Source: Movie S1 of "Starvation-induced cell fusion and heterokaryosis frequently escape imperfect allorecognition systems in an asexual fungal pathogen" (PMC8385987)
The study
The authors pair conidia (spores) and germlings of different strains of Verticillium dahliae, an asexual plant-pathogenic fungus, in a nutrient-poor medium. They use live-cell imaging to study fusion through conidial anastomosis tubes (CATs, thin bridges between spores or germlings) and the fate of the cells and nuclei involved.

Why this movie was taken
It follows one pairing of two strains, PH and BB, traditionally classed as vegetatively "incompatible". PH expresses free sGFP, which labels the cytoplasm; BB expresses sGFP-tagged histone H1, which labels nuclei. Both markers are green, so the strains are told apart by where the signal lies. Left panel: green fluorescence alone. Right panel: what appears to be the same field as a transmitted-light image with green overlaid (panels are not labelled). Epifluorescence microscopy at 24 °C; 7 frames, with a printed clock from 00:00 to 01:00, read as hours:minutes from the stated 10 min interval. No scale bar is shown.

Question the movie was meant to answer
How do the cells of the two strains behave towards each other over time, and does the distribution of green signal in either of them change, and when?

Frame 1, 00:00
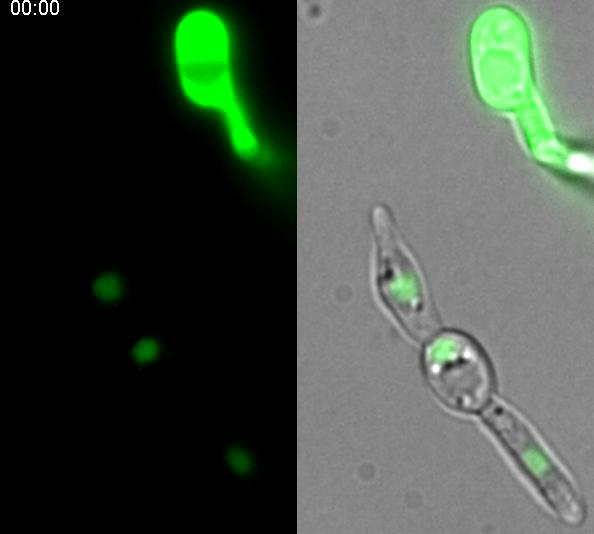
Two separate germlings of *V. dahliae* share a nutrient-poor medium, a condition that favours CATs. The PH cell is a conidium with a germ tube, filled throughout with free sGFP. A large rounded body, probably a vacuole, partly excludes the protein and leaves a dimmer zone. The BB germling has a swollen central cell, probably the original conidium, with an elongated compartment at each end. Histone H1-sGFP marks one nucleus in each of the three compartments, while their cytoplasm shows no detectable signal.

In fungi generally, CATs home toward each other, the walls are remodelled at contact and the plasma membranes merge. Because free sGFP is small and soluble, an open pore should let it spread into BB cytoplasm within minutes at most, so BB would change from nuclear to whole-cell signal. In other filamentous fungi, fusion between incompatible strains often triggers septal plugging, vacuolation and death of the fused compartments. The pairing tests whether these strains fuse at all and what follows.

For now they are unfused: a clear gap separates them, and PH sGFP remains confined to its own cell. BB's nearer compartment narrows to a slender tip facing PH, possibly a CAT, though one frame cannot show directed growth.

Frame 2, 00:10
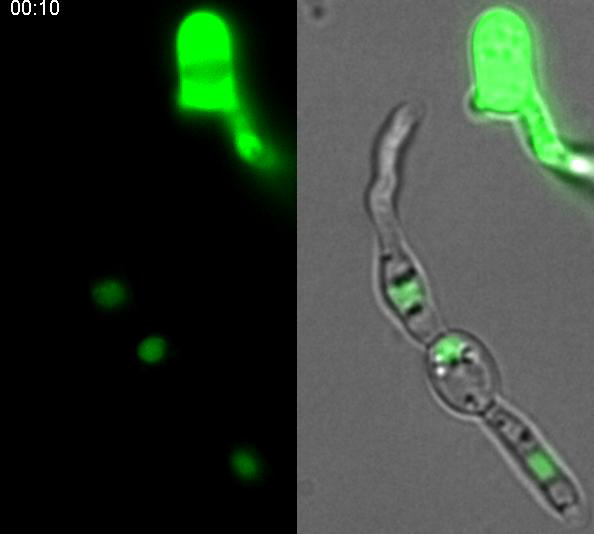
BB is growing fast toward PH: its near tip has extended a slender tube by roughly one PH conidium length in 10 minutes, bending partway so that the new end leans toward the PH cell. This turn strengthens the earlier suggestion that it is a CAT homing on a partner. The steering is probably chemotropic, with vesicle delivery at the apex shifting toward a diffusible signal, though a chance bend is not excluded.

All three BB nuclei stay in their compartments, so the tube has advanced without carrying a detectable nucleus.

PH also changes on the side facing BB. Its rounded base becomes squarer, and a small corner pushes out toward the BB tip. The sGFP-filled cytoplasm extends into this corner, stopping only at its thin outer rim, so PH may be starting a reciprocal outgrowth.

A gap remains and BB cytoplasm shows no sGFP, so there is no sign of fusion yet.

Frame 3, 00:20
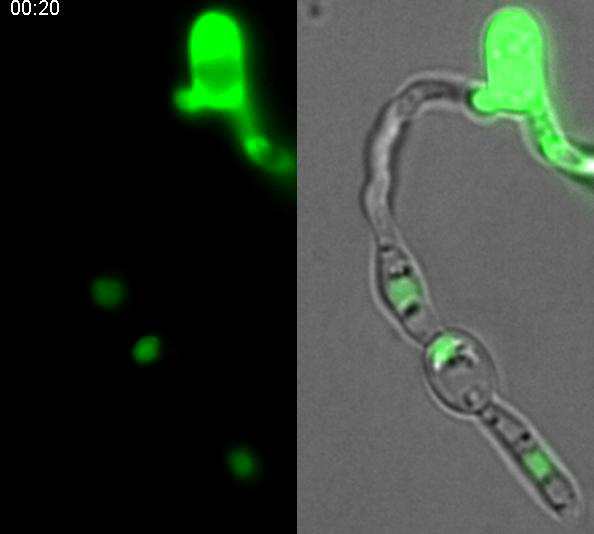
BB's tube has found its target: in 10 minutes it curved through roughly a right angle and grew up to the small outgrowth on PH, so the two now appear to touch tip to tip. A second turn ending precisely on that outgrowth makes chance bending unlikely and supports a CAT homing on its partner.

PH is responding too. The corner is now a short peg filled with sGFP. In other *V. dahliae* pairings, one common form of fusion also joins a long CAT to a peg induced in the partner (PMC8139932). Attraction therefore looks mutual, although BB covers most of the distance. The PH conidium is displaced away from BB by about a quarter of its width, perhaps pushed by the advancing tip.

PH's sGFP stops sharply at the junction and BB's tube stays unlabelled, so contact has apparently come before cytoplasmic continuity. The walls are probably still being glued together and dissolved, with membranes unmerged. PH's sGFP-poor zone has already widened by about half, toward the base, so its probable vacuole is enlarging before any cytoplasm has mixed. BB's three nuclei hold their places, and neither cell collapses upon contact.

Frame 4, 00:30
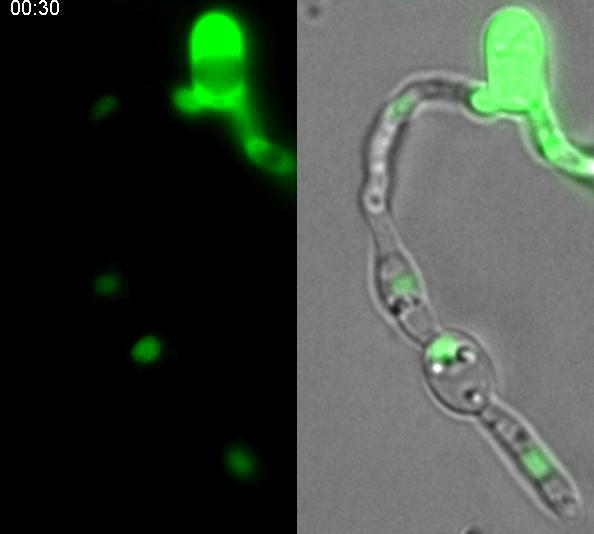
BB's leading nucleus has probably divided, sending one daughter into the CAT. BB now has four H1-sGFP nuclei instead of three. The new one is small and elongated along the tube, at the bend near PH, while the one left in the leading compartment is smaller and dimmer than before. Together the two carry roughly the histone signal of the former single nucleus, as expected for two daughters; the division itself fell between frames. The nuclei in the central cell and far compartment look unchanged, so neither simply moved in.

The daughter travelled nearly two PH conidium lengths within 10 minutes, probably drawn by microtubule motors. In other *V. dahliae* pairings nuclei did not divide between homing and fusion (PMC8139932), so this division is unusually early, or fusion is imminent.

A bright cross-band has also appeared in the transmitted-light view of BB's tube, between the two daughters, just on the PH side of a new rounded body, possibly a vacuole. It is probably a new septum: *V. dahliae* tip cells normally become uninucleate again by septation after division (PMC7762394).

The cells remain in contact, but PH's sGFP still ends at its peg and BB's cytoplasm stays unlabelled, so no open pore is evident.

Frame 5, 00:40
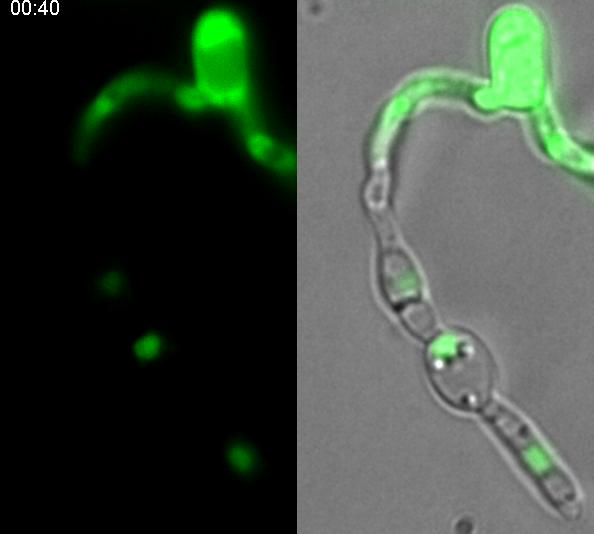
PH and BB have fused: a pore has opened at the CAT junction between 00:30 and 00:40, and PH's free sGFP now fills BB's curved tube as far as its lower part. Contact was visible by 00:20, so wall breakdown and membrane merger took roughly 10 to 30 minutes, in line with the 20–30 minutes reported for other *V. dahliae* pairings (PMC8139932). "Incompatible" strains can therefore establish cytoplasmic continuity.

The labelled cytoplasm fades along the tube and ends at the bright cross-band that was there at 00:30, leaving the rest of BB with nuclear signal only. A pore opened moments earlier could leave sGFP still spreading, but diffusion is fast and the stop coincides with the band. A septum that was in place before fusion is therefore the likeliest barrier, with its pore closed.

BB's daughter nucleus stays at the bend, looking brighter probably because sGFP surrounds or enters it. The nucleus in the leading compartment is fainter, and large vacuole-like spaces are clearer there. PH's dim zone, already widening before the pore opened, has spread further, now toward the apex of the conidium. This suggests continued vacuole enlargement, but neither cell has collapsed.

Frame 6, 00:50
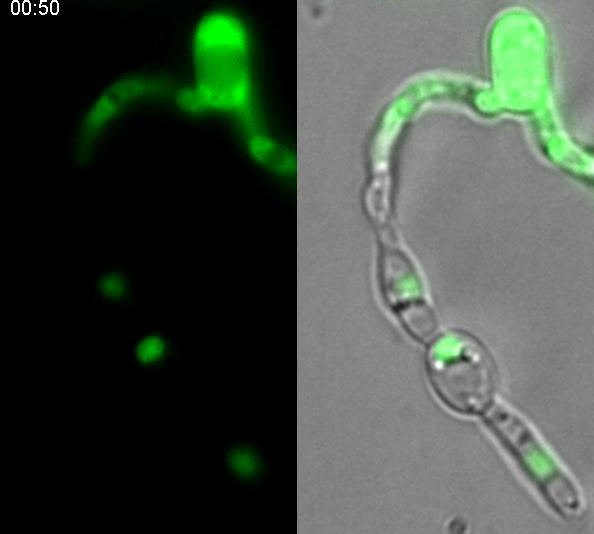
The fused compartment remains open to PH but sealed off from the rest of BB. PH's sGFP still ends at the bright cross-band near the tube's base, 10 minutes after it was first seen there, and the gradient leading to it is unchanged. A free protein still diffusing would have moved on, so this strengthens the case for a barrier, most likely a septum with a closed or plugged pore. Only BB's CAT and its single nucleus now share cytoplasm with PH.

Inside that shared compartment, a dark gap that excludes sGFP now crosses much of the tube beside the daughter nucleus, and small sGFP-free spots pepper PH's base. They are probably vacuoles, which could be an early incompatibility response or ordinary vacuole growth in starved cells. The daughter nucleus is broader, less compact and dimmer than at 00:40. BB's other nuclei did not blur with it, so a general focus loss is unlikely. Loss or spreading of tagged histone is possible, though falling sGFP around the nucleus or a local tilt could contribute.

BB's other three nuclei persist. The one in the leading compartment is brighter again, so its fading at 00:40 was not lasting decline. Neither partner has collapsed.

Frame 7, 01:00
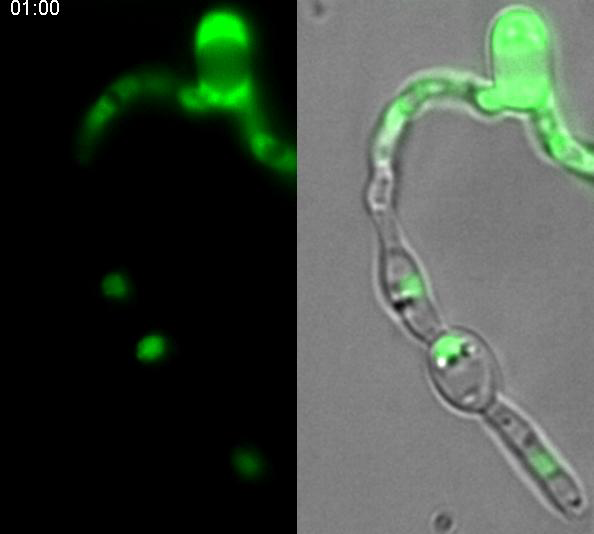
The fused compartment still holds its shape but is increasingly vacuolated, 20 to 30 minutes after the pore opened. PH's sGFP-poor zone has darkened sharply and widened slightly, so its large vacuole probably now fills most of the conidium's middle. The sGFP-rich cytoplasm is left as a cap at the apex and a curved band at the base. The small sGFP-free spots seen there at 00:50 are less distinct, perhaps because some vacuoles merged with it. In BB's tube, the gap beside the daughter nucleus has deepened. The brightest patch is still at the nucleus's position, about as bright as at 00:50 but broad and two-lobed, so a compact nucleus can no longer be picked out with confidence. It may be losing tagged histone or simply be masked by sGFP.

The sGFP boundary has not moved for 20 minutes and still coincides with the bright cross-band rather than with the rounded body beyond it. That favours a closed septum over the body itself as the barrier.

BB's other three nuclei persist in unlabelled cytoplasm. Neither partner has collapsed, so within this hour the movie shows fusion and containment, but no clear cell death.

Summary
Starved germlings of *V. dahliae* can join through CATs: cells find each other, glue and dissolve their walls, and merge membranes. At 00:00 PH and BB were separate, with free sGFP confined to PH and H1-sGFP marking three BB nuclei. BB's near tip grew a tube that turned toward PH by 00:10 and met a small PH peg by 00:20, consistent with mutual, probably chemotropic, attraction. By 00:30 a fourth BB nucleus lay in the tube, probably the daughter of a division in the leading compartment that fell between frames, and a bright cross-band, probably a septum, separated it from its sister. By 00:40 PH's sGFP had entered the tube, showing that a pore had opened. The protein stopped at this band and advanced no further through 01:00, so mixing was confined to BB's tip compartment. PH's vacuole-like zone, widening since before fusion, kept expanding. A gap opened in the fused tube, and the daughter nucleus became hard to distinguish, but neither cell collapsed.

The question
BB grows to PH, PH answers with a peg, and the two fuse despite their "incompatible" label. The movie answers this clearly: approach and contact appear at 00:10–00:20, and signal transfer occurs between 00:30 and 00:40. BB's tube gains cytoplasmic sGFP, while the rest of BB keeps only nuclear signal through 01:00. PH keeps its sGFP, though its sGFP-poor zone widens from 00:20 onward. BB's nuclear signal also changes, from three nuclei to four at 00:30.

The outcome is only partly answered. The daughter nucleus is obscured by sGFP, PH nuclei are unlabelled, and one pairing followed for 20–30 minutes after fusion cannot settle whether incompatibility later kills the shared compartment. In earlier fusions of BB with another incompatible strain, the fused cell lost its nuclear signal and shrank while neighbouring compartments were spared (PMC7762394). This hour may therefore show only the start.

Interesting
1. The barrier was probably in place before the pore opened: the cross-band is visible by 00:30, after the division, and sGFP later stops exactly there. Containment would then be partly built in. In the authors' second PH × BB movie, sGFP likewise stops at a septum already stained at the start. That septum becomes intensely calcofluor-bright and the fused cell shrinks within about 20 minutes of transfer being seen, so sealing may be reinforced afterward. I am fairly confident of a septum here, but this movie has no wall stain. Septa can also restrict flow temporarily in ordinary *V. dahliae* fusions (PMC8139932). Photobleaching sGFP across the boundary and comparing self-pairings would test what is specific to incompatibility.

2. The daughter nucleus may be degrading in the shared cytoplasm, since it becomes broader and dimmer between 00:40 and 00:50 and stays so at 01:00, while BB's other nuclei persist. Confidence is low, because sGFP could simply mask it. Histone tags of two different colours, one per strain, plus a DNA stain, would show which nuclei survive.

3. PH's probable vacuole starts widening by 00:20, at contact but before any sGFP transfer, and continues after fusion. Cytoplasm export or a reaction to mixing therefore cannot explain its onset; starvation or the fusion programme could, with incompatibility perhaps adding to it later. The widening of the sGFP-poor zone is clear, but its cause is not. A vacuolar membrane marker, viability dye and unfused or self-fused controls would separate these.

